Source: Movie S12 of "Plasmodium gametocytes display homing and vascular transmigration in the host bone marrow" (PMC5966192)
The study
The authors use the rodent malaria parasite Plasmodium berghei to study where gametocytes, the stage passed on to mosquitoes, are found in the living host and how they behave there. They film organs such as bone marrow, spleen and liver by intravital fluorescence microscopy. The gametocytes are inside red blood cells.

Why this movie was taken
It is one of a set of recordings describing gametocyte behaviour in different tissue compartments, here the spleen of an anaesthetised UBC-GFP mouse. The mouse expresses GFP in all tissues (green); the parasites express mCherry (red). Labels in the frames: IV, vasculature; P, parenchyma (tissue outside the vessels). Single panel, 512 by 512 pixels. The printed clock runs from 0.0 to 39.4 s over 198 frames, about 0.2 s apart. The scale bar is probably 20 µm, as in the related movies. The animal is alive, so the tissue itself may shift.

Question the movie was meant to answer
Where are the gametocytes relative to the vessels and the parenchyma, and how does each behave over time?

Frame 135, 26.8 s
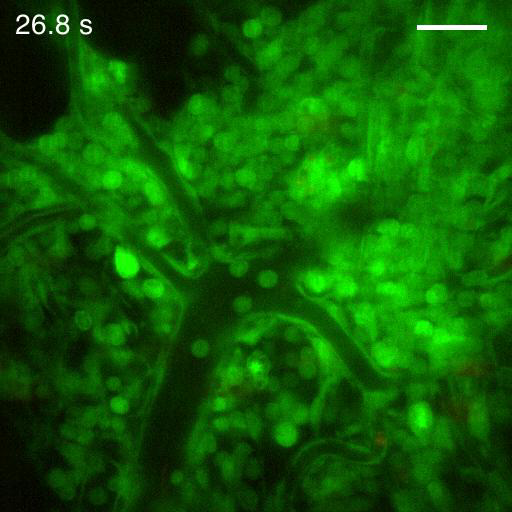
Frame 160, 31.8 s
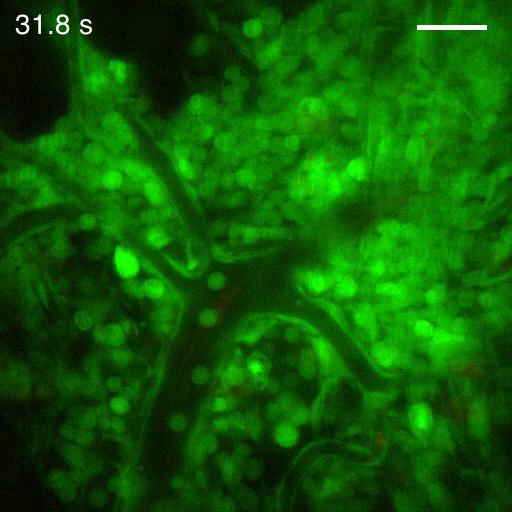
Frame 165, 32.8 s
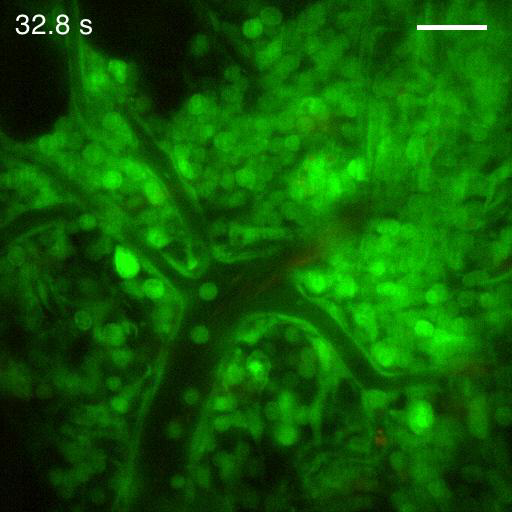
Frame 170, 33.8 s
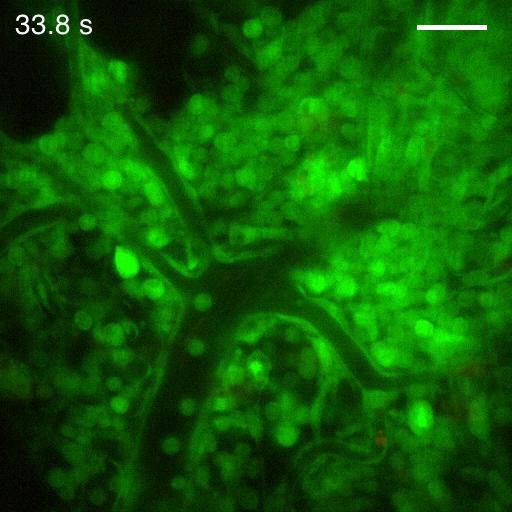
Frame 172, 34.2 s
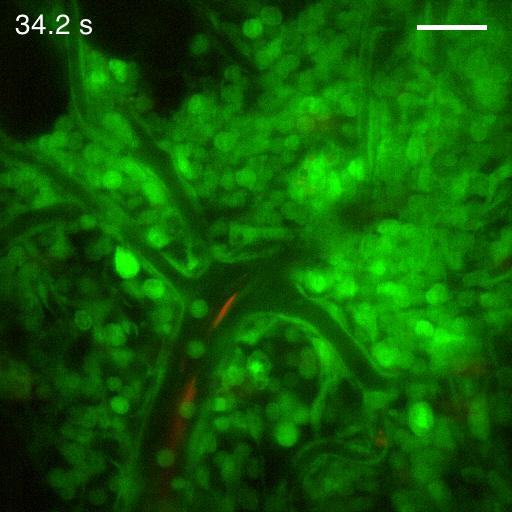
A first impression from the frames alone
Two rolling leukocytes slow and then slip at nearly the same point on the wall, about 8 s apart. Seen: the leading leukocyte slows from roughly 5 to about 2 µm/s (if the bar is 20 µm) from about 26.8 s, then jumps to about 9-10 µm/s after 30.2 s. A later cell slows to about 1.5 µm/s in the same short stretch from about 33.6 s, then slips at about 13 µm/s after 38.0 s. My rough positions put the two release points within about 1-2 µm. A third cell, following a line a few µm nearer the vessel middle, passes the same level at about 6 µm/s without slowing. The first and third cells both slow again roughly 12-15 µm farther down. Known: selectin-mediated rolling is stop-and-go. Inference: the wall may have fixed adhesive patches, such as dense selectin, a junction or a bulging endothelial nucleus, that cells must cross one after another. The notes treat slips as individual chance events; a shared site would make the endothelium the pacemaker.

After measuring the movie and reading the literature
Rolling white cells slow at shared vessel sites
In one small spleen vein of a live mouse, three of three white blood cells rolling in single file slowed and then sped up within about 2.5 µm of the same point at different times, and farther down five of six tracked cells were slowest within 1.6 µm of each other, so position along the vessel seems to set their pace, for a reason the movie cannot show.

The movie shows parasites racing through a spleen vein. The same vein carries slow round green cells, presumably leukocytes. The first reader claimed that two of them slowed and slipped at almost one place.

What could not be tested comes first. Nothing here labels adhesion molecules, junctions or depth, and none of the four other movies opened gives cells that can be tracked for this purpose. The cause is therefore inference, and the result concerns one vessel.

The observation holds. The leading cell fell to 1.9 µm/s and released at 11.5; the later one fell to 1.5 and released at 13.9, 7.6 s afterwards and 1-2 µm away. A third, earlier cell on the same line released within 2.5 µm of them. So 3 of 3 same-lane cells do this, and 0 of 2 cells 3-4.5 µm to the side. Profiles of speed against position agree within the lane (p=0.003-0.006) and speeds are not locked in time.

This first site is not strong alone. Two cells give p=0.11, three in a given lane p=0.013, but p=0.11 if any three of five could have been picked. The third cell is hidden by a bright neighbour for several frames; with that stretch masked it still resembles the leading cell but only weakly the later one. A bump from that neighbour may have freed it. Across all lanes there is no common profile.

A second site is firmer. About 15 µm farther down, 5 of 6 cells reach their slowest speed within 1.6 µm of each other; shuffled tracks give p=0.001, or 0.018 with the sixth cell, which does not slow. I noticed this site before testing it, so the p-values are optimistic. Its slow cells are spread over about 4 µm sideways, so it is not confined to a lane and could be local geometry or flow.

Eighteen frames have blank bands and about half hold pictures from later in the movie. They were dropped; left in, they create false jumps.

A fixed spatial cause is likely (0.75). A sticky patch is only one candidate (0.35); a bulging nucleus, a junction or a change in depth are others. Calling the endothelium the pacemaker goes beyond the data.

The source paper pools leukocyte speeds and does not plot this. The nearest work opened is rolling on printed selectin stripes and exit hotspots for neutrophils. What is left as new is the repetition by successive rolling cells in a living spleen vein. Decisive test: many rolling cells per vein, in three dimensions, with selectin and junction labels.

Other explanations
1. Independent chance slips: site 1 alone does not exclude it (p=0.11 after selection); site 2 argues against it (p=0.001, or 0.018 with B). 0.2. 
2. Flow pulses acting on all cells: A-B r=0.00, A-E -0.06; neighbours do not jump at the releases, though B rises modestly (1.8 to 3.9) and D from 0.5 to 1.9 µm/s at A's release. 0.03. 
3. Geometry or flow (bump, nucleus, change in depth, side stream): projected width is constant at 11-13 µm in the stretch, but depth is unseen; site 2 crosses lanes. A form of fixed cause, 0.4. 
4. Knocks by passing parasites or cells: G passes E just before its release and a parasite overlies that spot at frames 88-90; for A and B no red signal lies on the cell footprint in the 3 frames before release, but one lies near the site at 189, two frames before B. Likely only for E; 0.05 as the general cause. 
5. Tracking or frame-order artefact: scrambled frames exist but were dropped; raw crops show the events. 0.02.

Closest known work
Nearest opened: PMC3110418: cells rolling on printed P-selectin patterns track the edge, then detach; rolling speed is measured separately on edge and plain regions. Same: place on the surface governs rolling and release. Differs: artificial surface, known adhesive. 
PMC8437435 (opened): endothelial junctional protrusions are shared exit hotspots for neutrophils. Differs: crawling and exit, not rolling speed. 
PMC5966192 (opened): source paper, pooled speeds only. 
PMC10503216 (abstract opening only): ICAM-2 and diapedesis hotspots. PMC6008471 (abstract opening only): adhesion at venule expansions. 
Left as new: successive rolling cells repeating slow and fast stretches at fixed places in one living spleen vein. That rolling is stop-and-go and selectins are patchy is remembered, not tested. Searches cover only titles and abstracts of open papers, so older work may be missed.

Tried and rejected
Common time-locked change (not found). Parasite collision as general trigger (not supported for A; B doubtful; E possible). Narrowing of the vessel (none in this stretch). One profile for all cells in all lanes (not found, r=0.01-0.09). Site 1 convergence of any three of five cells (not significant, p=0.11). Automatic linking broke tracks at slips and confused E with the bright cell, so gaps were seeded by hand from raw maxima; this uses judgement. Cell F was lost by the tracker and dropped.

